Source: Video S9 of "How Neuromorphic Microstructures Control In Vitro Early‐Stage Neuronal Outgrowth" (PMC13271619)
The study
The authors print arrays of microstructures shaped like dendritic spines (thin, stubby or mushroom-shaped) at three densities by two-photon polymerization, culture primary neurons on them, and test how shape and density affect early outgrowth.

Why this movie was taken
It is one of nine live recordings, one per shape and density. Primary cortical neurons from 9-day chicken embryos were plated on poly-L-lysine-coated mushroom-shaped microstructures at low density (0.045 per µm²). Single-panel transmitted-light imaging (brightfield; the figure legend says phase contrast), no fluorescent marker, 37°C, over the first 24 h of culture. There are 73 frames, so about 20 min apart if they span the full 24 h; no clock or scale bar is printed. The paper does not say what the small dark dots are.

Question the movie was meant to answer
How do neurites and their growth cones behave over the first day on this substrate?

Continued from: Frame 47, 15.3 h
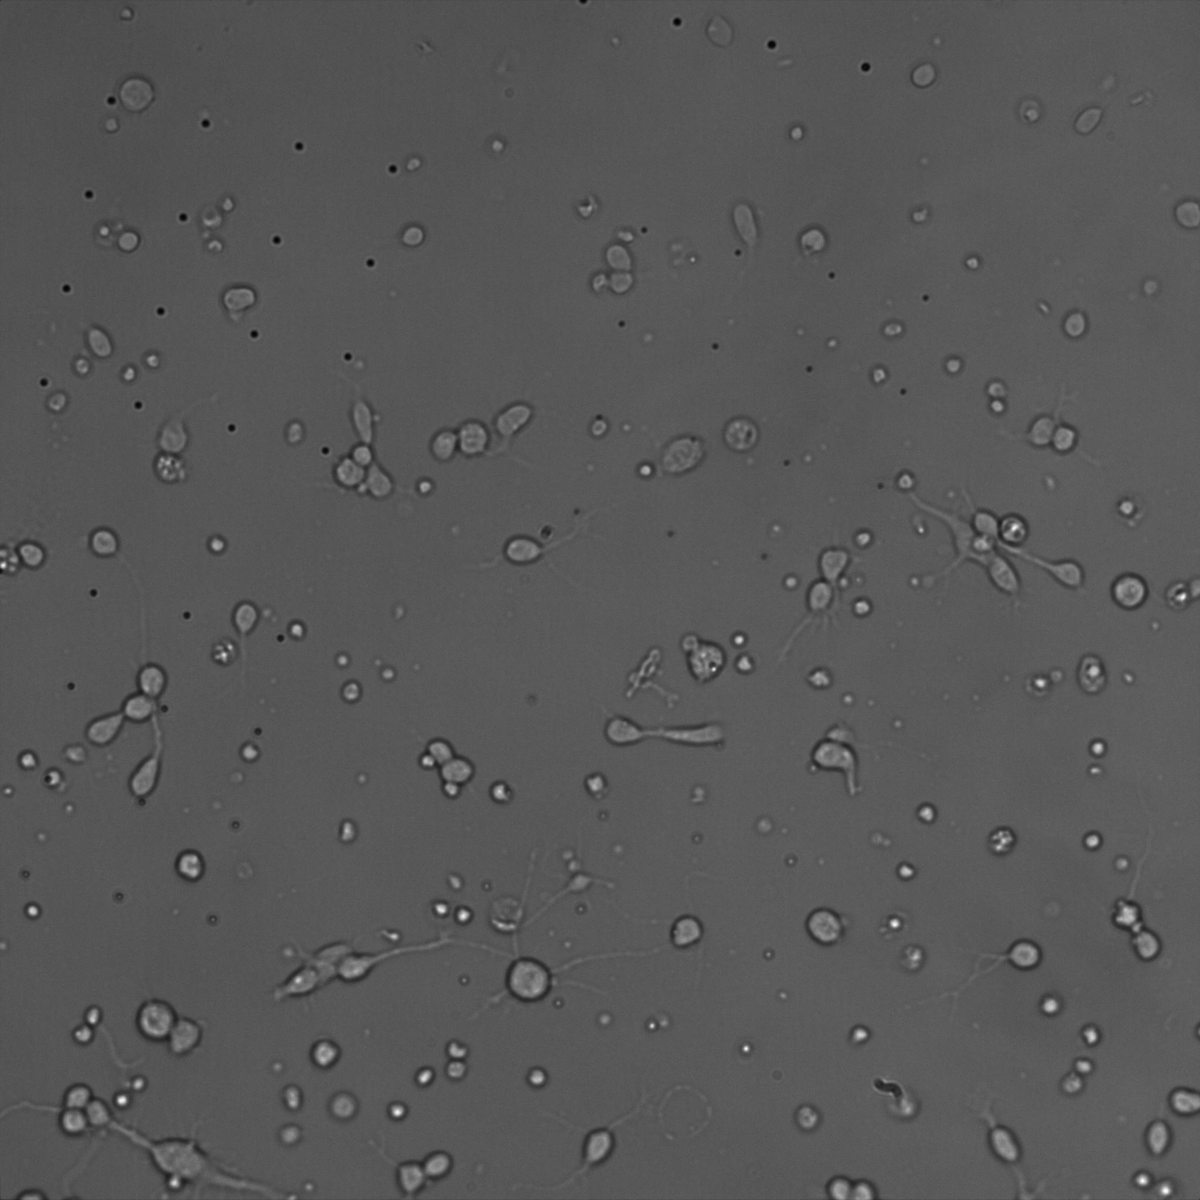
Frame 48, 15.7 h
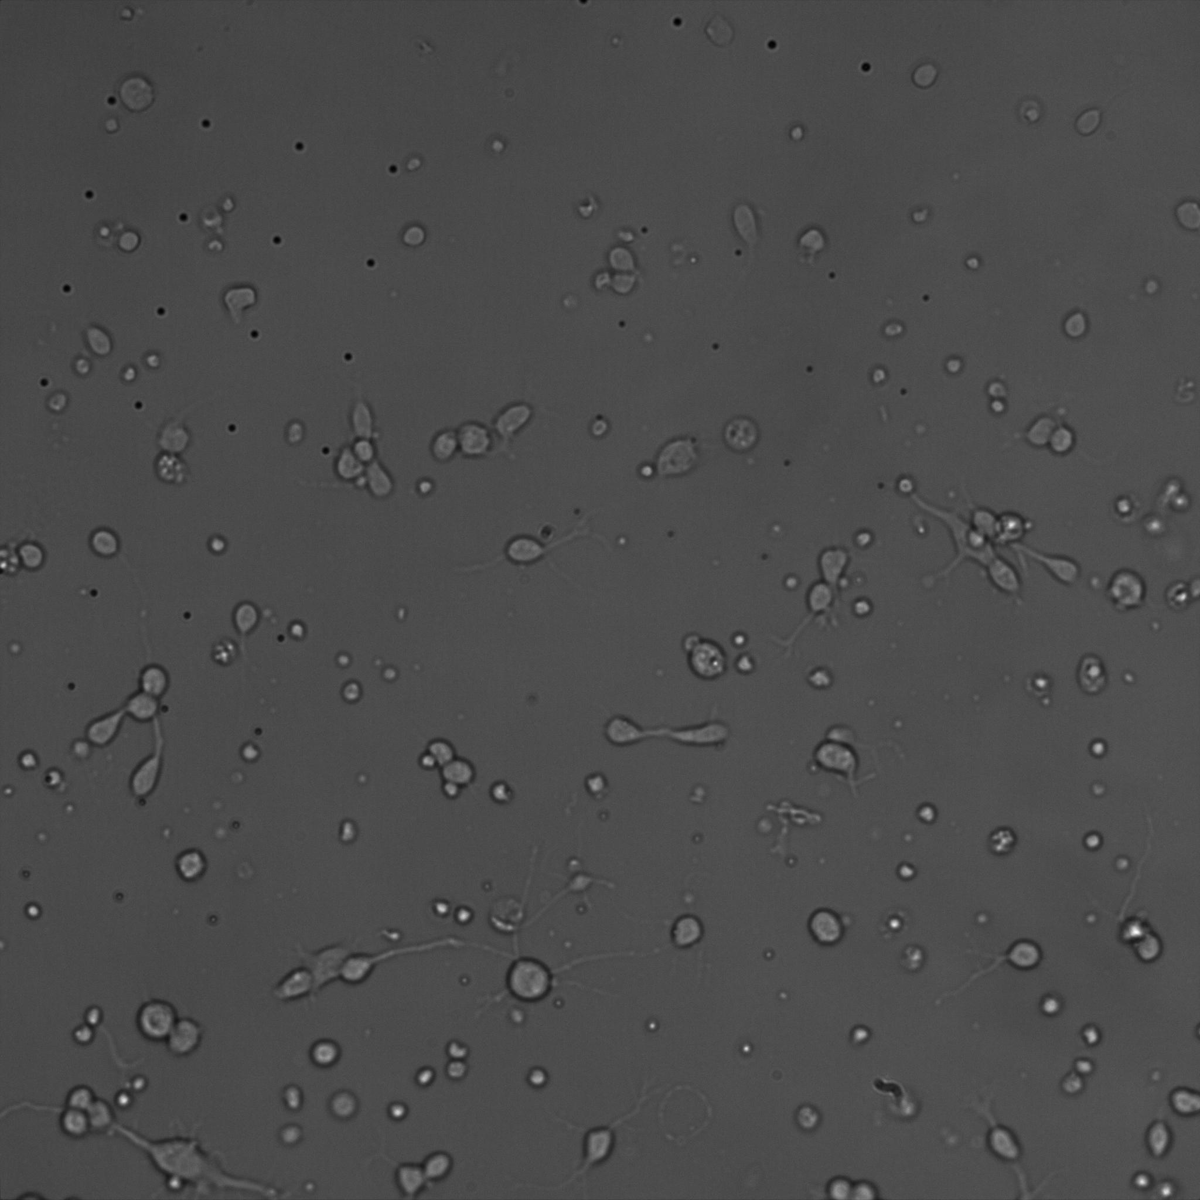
The neurons are probing again, mostly by splitting or lengthening their tips. The hooked cell's thick lower process thins and ends in a fork, and the lower-left neurite of the pair above it also forks, consistent with actin-rich growth cones dividing between two directions. The teardrop-shaped neuron's new process lengthens within 20 minutes to at least its soma's length, making the cell clearly bipolar. The triangular upper-left cell regrows part of its lost tail, so that withdrawal was not final, and a rounded cell in the upper right begins to taper.

Other processes still fail. The upper pair at right no longer shows its upward process, and the lower-right neuron's long branched neurite draws back. The right-hand cluster's thick link to its neighbour now looks split near the cluster; partial detachment is possible, but the shifting, more granular body beside it obscures the junction.

At lower right, the granular body now overlaps its neuron while the strand beyond remains, perhaps no longer joined to it. The far-right round cell roughens again, favouring blebbing. No dot-guided turning is resolved.

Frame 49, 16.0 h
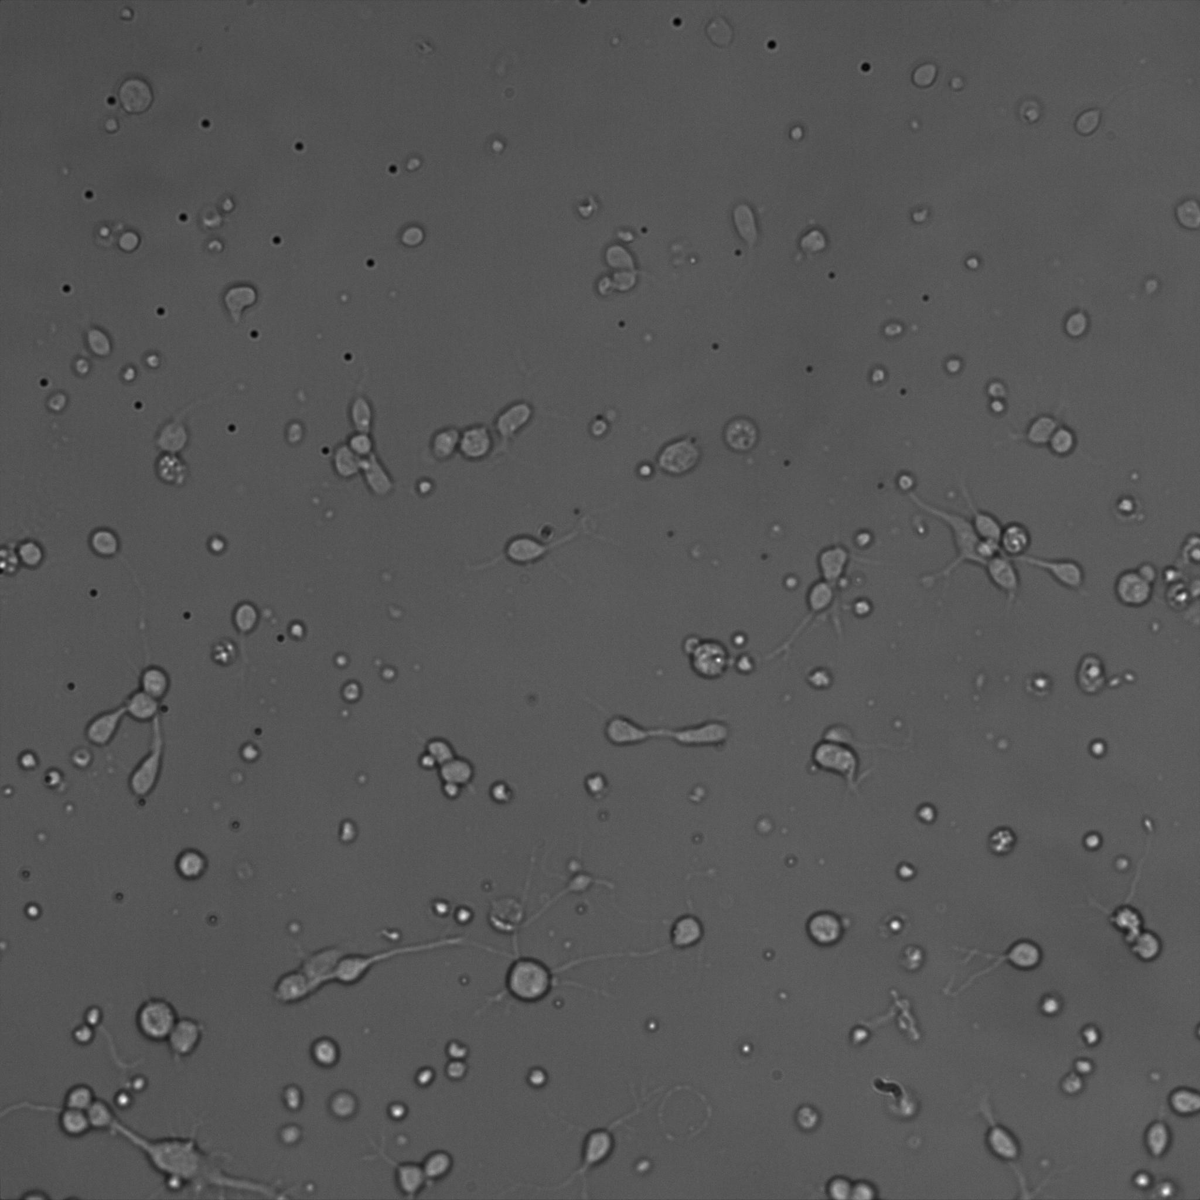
The neurons are in a phase of renewed sprouting, with fine processes added more often than lost. The middle pair's left cell puts out a thin process away from its partner, the pair below and left of the right-hand cluster lengthens its forked neurite and adds a rightward one, and the round soma beside the multipolar neuron extends a hooked upper process. The multipolar neuron's right arm again appears to reach that soma. Such fast, hair-thin growth is probably actin-led and not yet stabilised.

Elsewhere, the lower-right neuron's long neurite curls at its tip while its upper process branches, consistent with competition between arms.

At lower right, the granular body backs partly off its neuron toward the outer strand, so the strand is probably still joined and pulling, contrary to my earlier suspicion. The right-hand cluster's link looks continuous again, weakening the case for detachment. No dot-guided turning is resolved.

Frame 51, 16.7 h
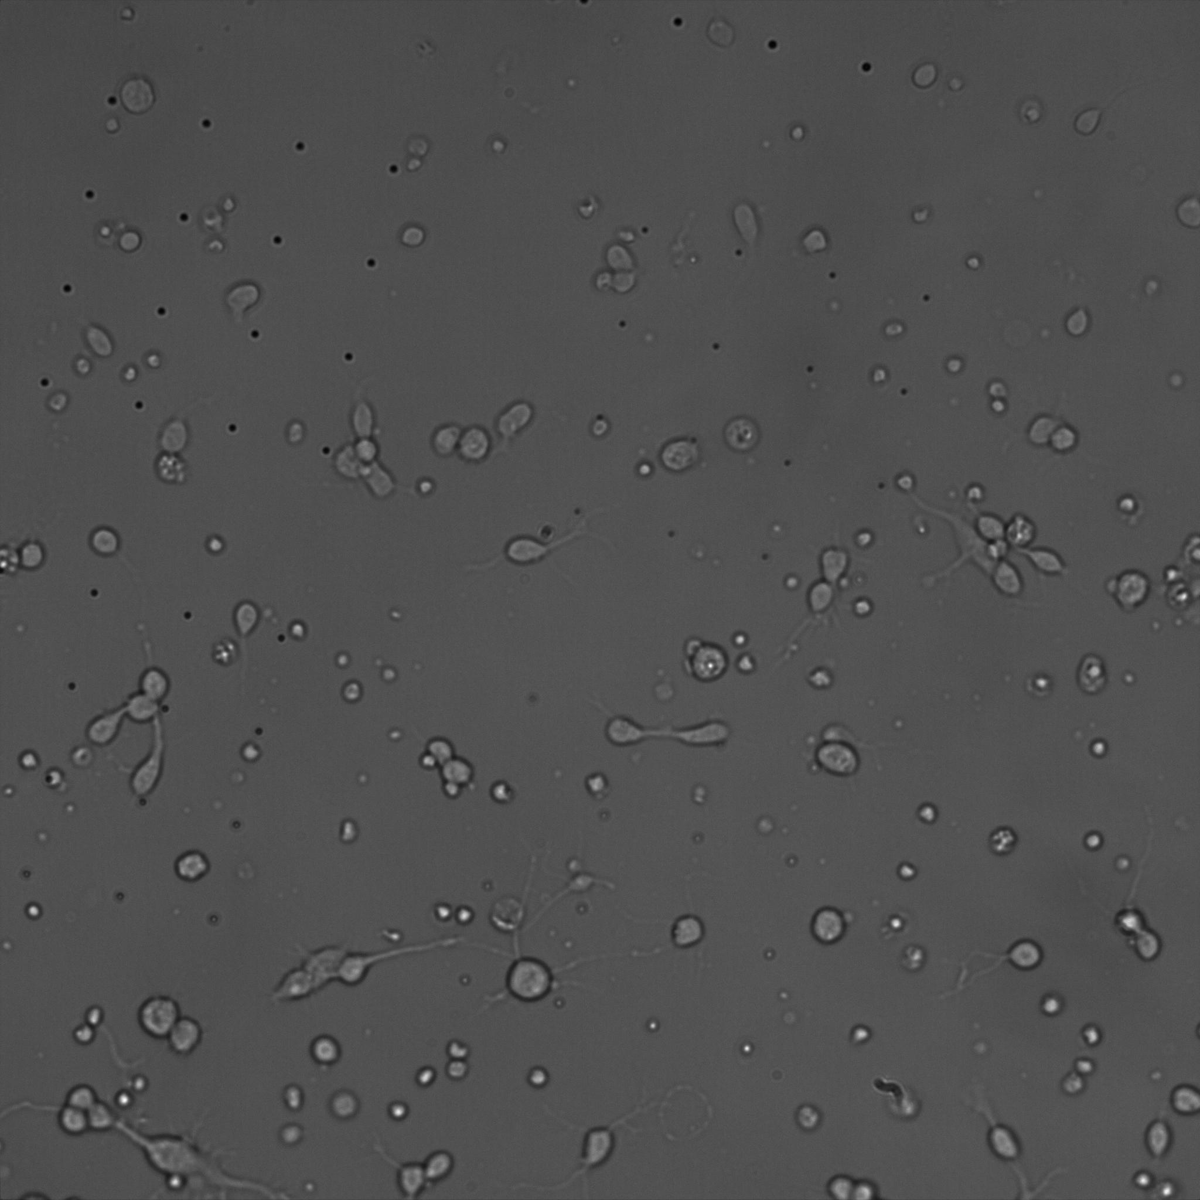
The neurons swing back toward withdrawal and tightening, so the sprouting at 16.0 h was brief. In the right-hand cluster, the neighbour is drawn inward along its thick link, mostly after 16.3 h, and stays tapered. This adds to the evidence that the link bears load and that contraction can overcome the neighbour's adhesion.

The hooked cell draws its thick forked process in to a stub by 16.3 h and is a smooth oval by 16.7 h, so thickness alone did not stabilise it. The pair below and left of the cluster loses its rightward process and nearby short branches but keeps its long neurite, consistent with selective support by adhesion or microtubules. The multipolar neuron's right arm thins along its middle.

Growth continues locally: the left cell of the chain beside the multipolar neuron tapers outward, and the bottom bipolar neuron shows a longer lower-left neurite. The middle pair's new fine process also persists.

The granular body stays against its lower-right neuron, without further net retreat. The small body above the right-hand cluster arrives after 16.3 h, probably by drifting. No dot-guided turning is resolved.

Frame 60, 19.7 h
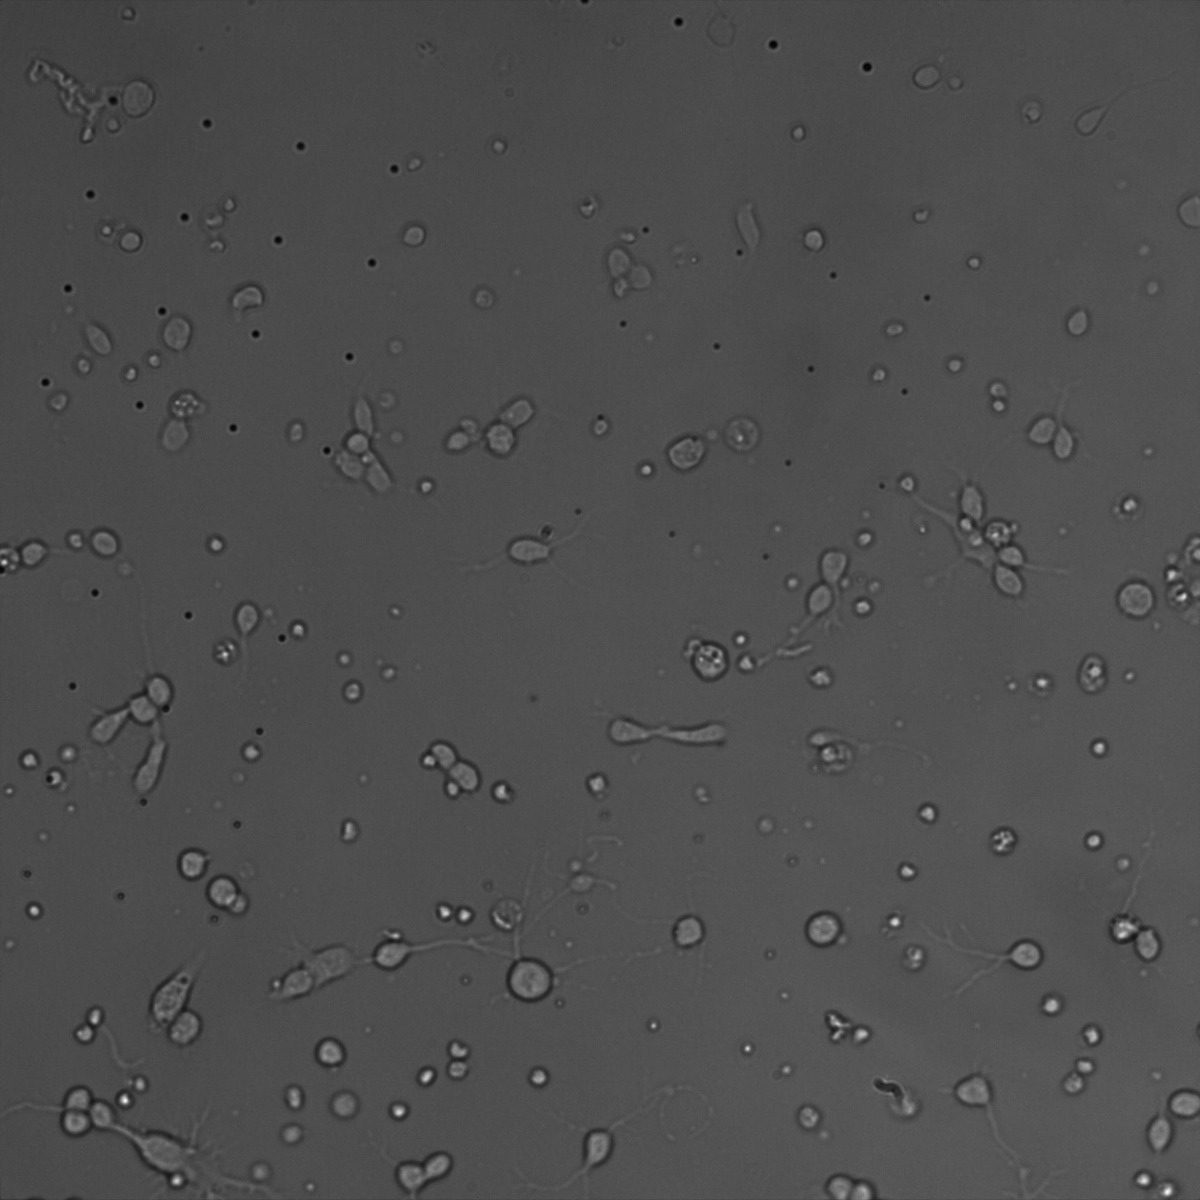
The neurons are changing position as well as shape, and the large multipolar neuron is losing arms. Its lower-left arm shrinks to a stub and its lower-right arm and the outer part of its upper arm fade by 19.7 h, probably retraction, because the soma's own contrast falls much less.

At the lower right edge, a soma travels almost two soma widths toward its short leading process, mostly after 18.7 h, leaving a longer trailing process; contraction probably freed weak soma adhesion. The right soma of the chain beside the multipolar neuron shifts away from its partners between 18.0 and 18.7 h, stretching a thin bridge. In the right-hand cluster, the neighbour is pulled in by 17.3 h, then extends a new outward process.

New links still form: the left-hand chain's round neighbour gains a fine strand to the left-edge cell by 18.7 h. The large round cell at lower left tapers by 18.7 h, the upper pair at right shows its upward process again by 17.3 h, and the branched lower-right neuron re-extends two arms.

The hooked cell collapses to a granular ghost by 19.7 h, so its earlier retraction may have been early decline; the long process beside it persists, so it probably belongs to the adjoining small cell. The granular body swings around its neuron without net retreat, still tethered. No dot-guided turning is resolved.

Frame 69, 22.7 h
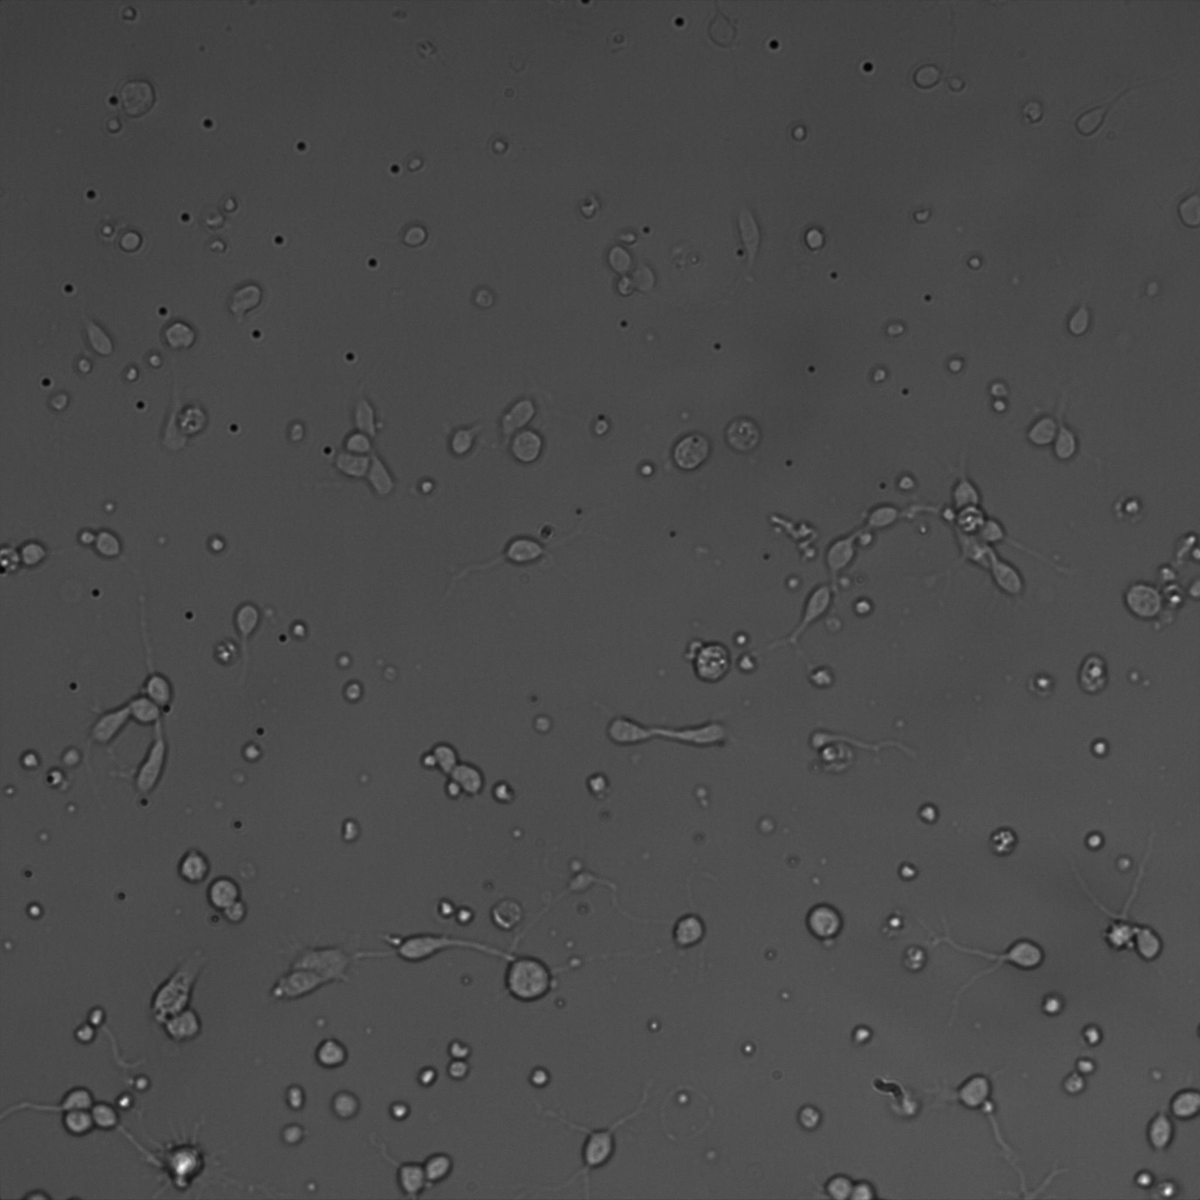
The neurons are joining separate groups into longer chains, even as one well-spread cell fails and another loses its arms. A round cell arrives between the right-hand cluster and the pair below it at 20.0 h, tapers by 20.7 h and gains a visible bridge to the cluster only by 22.7 h, as the cluster's nearby arm changes course. The pair's somata elongate and separate along the chain, consistent with tension passed through the newcomer.

The large multipolar neuron draws in the rest of its upper arm by about 21.7 h, and its right arm becomes hard to follow toward the neighbour. The soma at its left starts sliding toward it only after about 21.3 h, stretching the thin bridge to its old partners, so pull along the thicker link probably dominates. Elsewhere, the upper spindle-shaped cell extends a lower process, and at left a quiet oval cell sends one up toward its now angular neighbour.

The large bottom-left soma contracts after 22.0 h into a bright, spiky ball, probably acute contraction or dying, with retraction fibres; its earlier thick process did not ensure stability. The tangled mass beside the pair drifted there. No dot-guided turning is resolved.

